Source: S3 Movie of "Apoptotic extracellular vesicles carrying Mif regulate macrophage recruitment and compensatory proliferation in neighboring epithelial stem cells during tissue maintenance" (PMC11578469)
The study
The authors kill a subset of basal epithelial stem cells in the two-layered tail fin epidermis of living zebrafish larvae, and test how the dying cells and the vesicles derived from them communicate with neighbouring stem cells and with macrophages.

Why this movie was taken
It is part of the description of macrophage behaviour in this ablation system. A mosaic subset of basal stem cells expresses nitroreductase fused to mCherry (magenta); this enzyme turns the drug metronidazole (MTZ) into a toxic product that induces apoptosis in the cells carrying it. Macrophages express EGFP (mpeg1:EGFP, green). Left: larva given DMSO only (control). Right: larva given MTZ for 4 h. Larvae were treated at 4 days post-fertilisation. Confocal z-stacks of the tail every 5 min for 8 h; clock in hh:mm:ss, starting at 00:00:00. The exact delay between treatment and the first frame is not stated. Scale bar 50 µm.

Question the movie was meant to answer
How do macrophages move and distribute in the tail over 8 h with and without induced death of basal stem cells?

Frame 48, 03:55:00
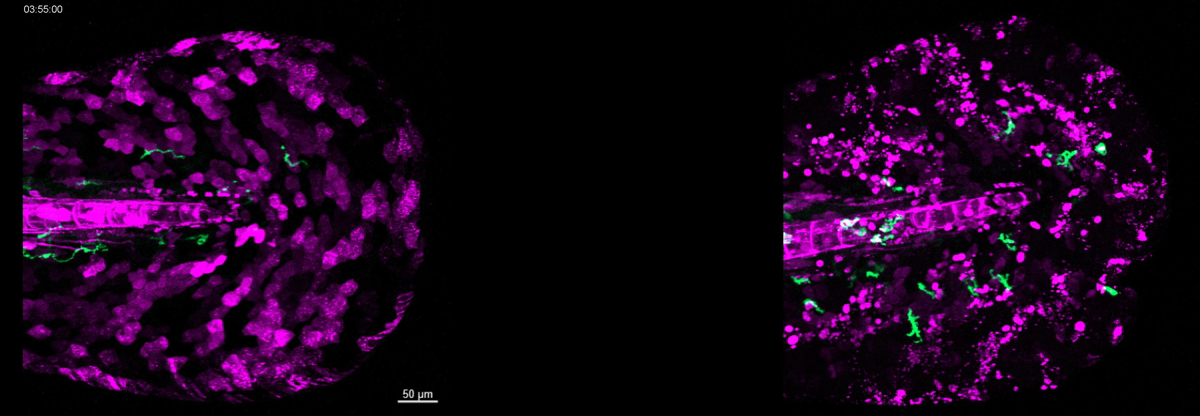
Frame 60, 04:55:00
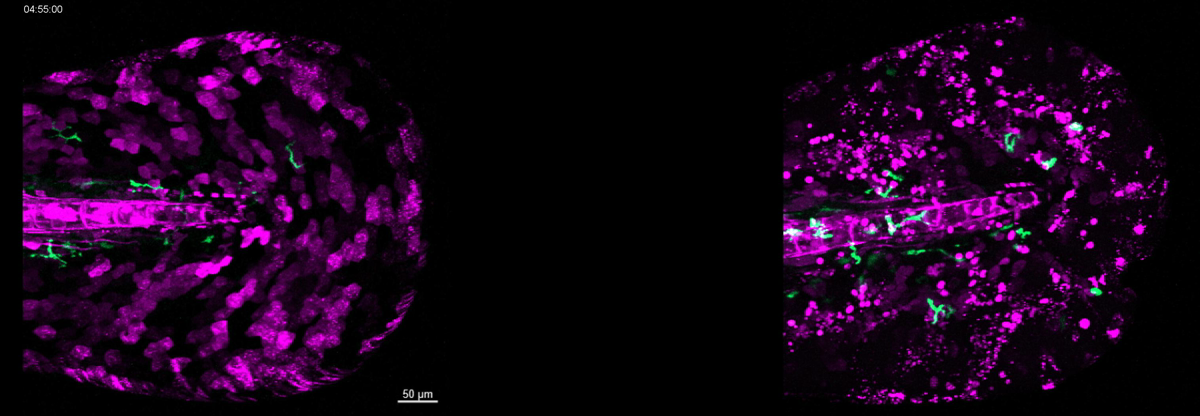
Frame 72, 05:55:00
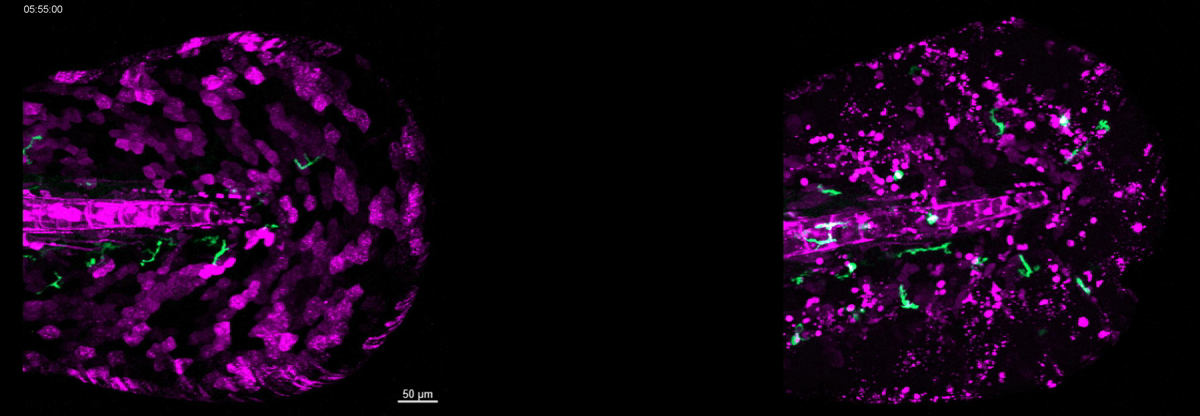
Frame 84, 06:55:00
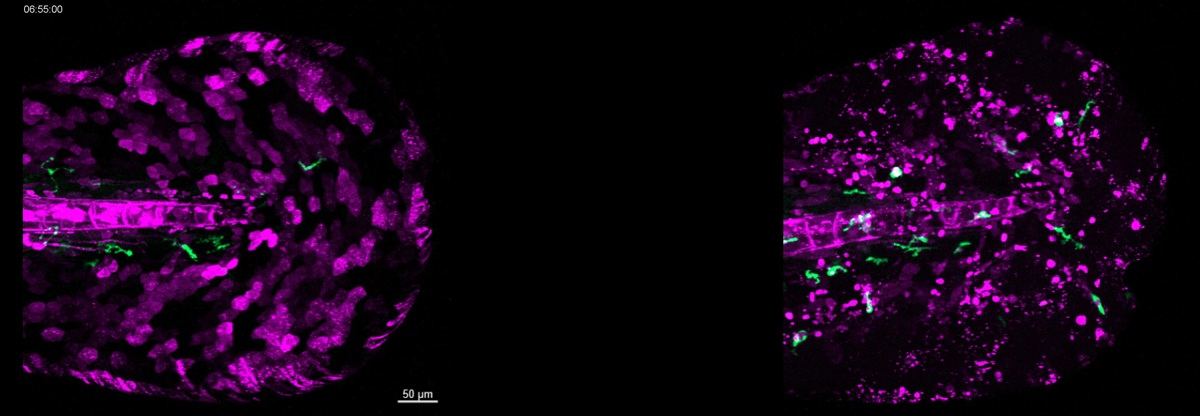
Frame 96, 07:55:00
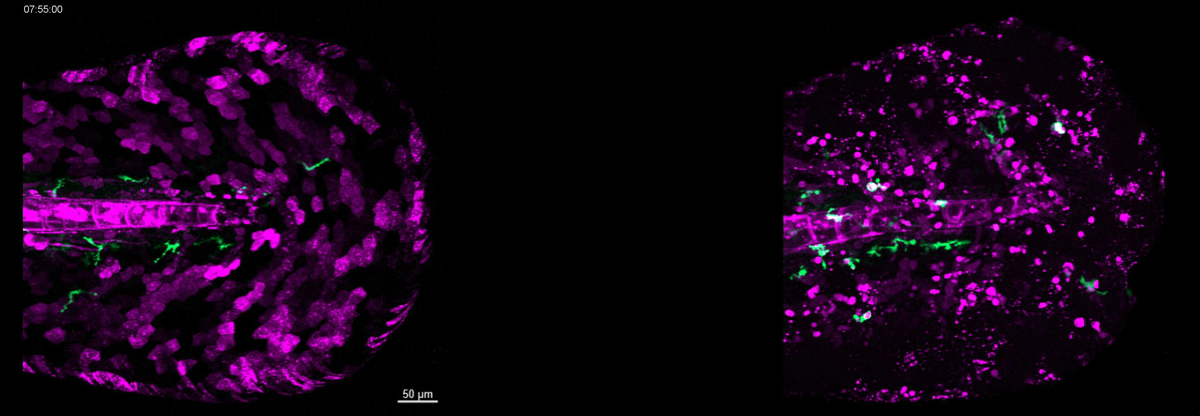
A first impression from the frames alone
Macrophages pull back from the fin fold toward the midline while uncleared corpses remain. Frames: macrophages are scattered through the fold early on. From about 04:30 many draw inward, and by 07:45-08:00 slender cells form an almost continuous line under the notochord. Round mCherry bodies are still plentiful dorsally and posteriorly, and most are untouched. Knowledge: macrophages are expected to stay while find-me and eat-me signals persist. Inference: the recruiting signal may be shorter-lived than the corpses, or the remaining bodies may be hidden inside neighbouring epithelial cells. Macrophages may instead return to the normal sub-notochord niche, which the DMSO larva also uses. Surveillance would then be ended by signal decay or masking, not by completed clearance. One larva only; loss of superficial focus could also favour deep cells.

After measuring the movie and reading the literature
Macrophages thin out ventrally, but no general retreat
In one fish larva whose skin stem cells had been killed, immune cells became scarce in the lower fin and denser under the body axis while some dead-cell bodies remained nearby, but those in the upper fin stayed, the total did not fall, and other larvae in the paper do not show a retreat.

After basal stem cells are killed, macrophages that normally line the body axis spread through the fin fold. The first reader saw them draw back to the midline while corpses remained, and suggested that the recruiting signal fades or corpses become hidden before clearance ends.

What this claim needs was not available: a marker of corpse exposure, a neighbour membrane label, depth-resolved counts and more larvae. The tests that could be run speak mostly against a general retreat. In this larva dorsal macrophages stay, and the total does not fall (13.1, 17.6, 15.6 objects). Of 15 usable ventral tracks, 3 moved clearly inward, 1 outward and 11 neither; 2 ended at the image edge. Whole-movie crossings were balanced. In other larvae, the paper's counts rise or hold for 8 h (Fig 6B, n=6; Fig 6D, n=4), and S9 Fig still shows macrophages in the ventral fold at 10 and 18 h after treatment.

What is seen, in one larva: ventral macrophage area fell about 70%, from roughly 1300 to 382 px, starting near hour 3 and at every threshold. The strip under the notochord thinned and then filled, from 0.11 of axis columns at frame 37 to 0.73 at frame 97, with about 2-3 cells visibly joining from the fold. It was already occupied at the start, and part of the gain is trunk axis sliding 63-73 µm tailward into view. Inner ventral bodies remained and 1 of 16 touched a macrophage at the end, but outer ventral bright debris fell 74%. Debris loss does not explain the bias, since dorsal debris fell as much while dorsal macrophages held.

The best reading is local redistribution toward the usual resting strip, which unablated larvae also occupy, partly exaggerated by sliding. This is inference, about 0.55; the cause is untested.

The paper already reports that macrophages clear few corpses (3-10 engulfments in 8 h) and that stem cells engulf them. Macrophage dispersal from damage is known in zebrafish larvae (PMC7604347). The remaining point is modest: the published counts appear to pool fold and strip cells (inference from Methods, a check, and DMSO values), so they exclude net loss, not a local shift. Recounting the existing movies with ventral fold, dorsal fold and strip separate would settle it.

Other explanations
1. Geometry and sampling: axial sliding of 63-73 µm, exit by the left edge, cells leaving the z-stack, GFP dimming. FOR: slide measured; 2 of 15 tracks end at the left edge; some late fold cells are dim. AGAINST: the slide runs along the axis, so perpendicular distance changes little; same-segment strip still refills from hour 2; red sharpness does not fall. About 0.25 as the main cause.

2. First reader's reading: the recruiting signal decays, or corpses are hidden in neighbours, before clearance. AGAINST: dorsal macrophages stay among bodies; published MTZ counts rise or hold to 8 h; S9 shows ventral-fold macrophages at 10 and 18 hpt; the needed tests (annexin V or another exposure marker, neighbour membrane label, second ablation) cannot be run here. FOR: inner ventral bodies remain, 1 of 16 touched; stem cells engulf corpses, rising through 8-10 hpt. About 0.1.

3. Local loss of debris ends local patrol. FOR: outer ventral debris -74%. AGAINST: outer dorsal debris fell 81% (2631 to 511 px) and inner dorsal 60%, yet dorsal macrophage area held; inner ventral debris fell only 20% where macrophages left. About 0.1.

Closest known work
Nearest: PMC7604347 (opened). Larval zebrafish macrophages gather at heart wounds and then leave by reverse migration to adjacent tissue; many recruited cells crawl along vessels. Same: macrophages disperse from damage. Differs: laser heart wound and tail resection, dispersal scored after 6 h, not related to uncleared epidermal corpses.

PMC11578469 (source, opened): same experiment; more macrophages after MTZ, little macrophage clearance; does not score ventral fold and strip separately.

PMC6413720 (opened): peripheral and caudal-haematopoietic macrophages differ in speed and recruitment after tail amputation; no return described in the passages read.

PMC6328554 (opened): nitroreductase/MTZ liver ablation recruits macrophages; no departure in the passages read.

PMC13522565 (abstract only): zebrafish epithelium engulfs apoptotic cells.

Left as new: only a ventral thinning in one larva while inner ventral bodies persist.

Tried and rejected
- Duplicate or spliced frames: none found by frame differencing.
- Axis motion faking a perpendicular change: the shift (+57 px x, -9 px y) follows the axis slope; it does add strip to the view.
- Threshold dependence: ventral decline at 3 of 3 thresholds.
- Focus loss: not seen in red sharpness.
- Directed inward migration: looked for and not established (3 inward, 1 outward of 15; crossings 4 in, 5 out).
- Debris loss as the cause of the ventral bias: dorsal debris fell as much or more.
- Per-frame axis fit: unreliable at frame 97, so a fixed line was used.
- Repetition in S1 and S2: no macrophages.
- Literature searches found no paper on macrophage departure while epidermal corpses remain.

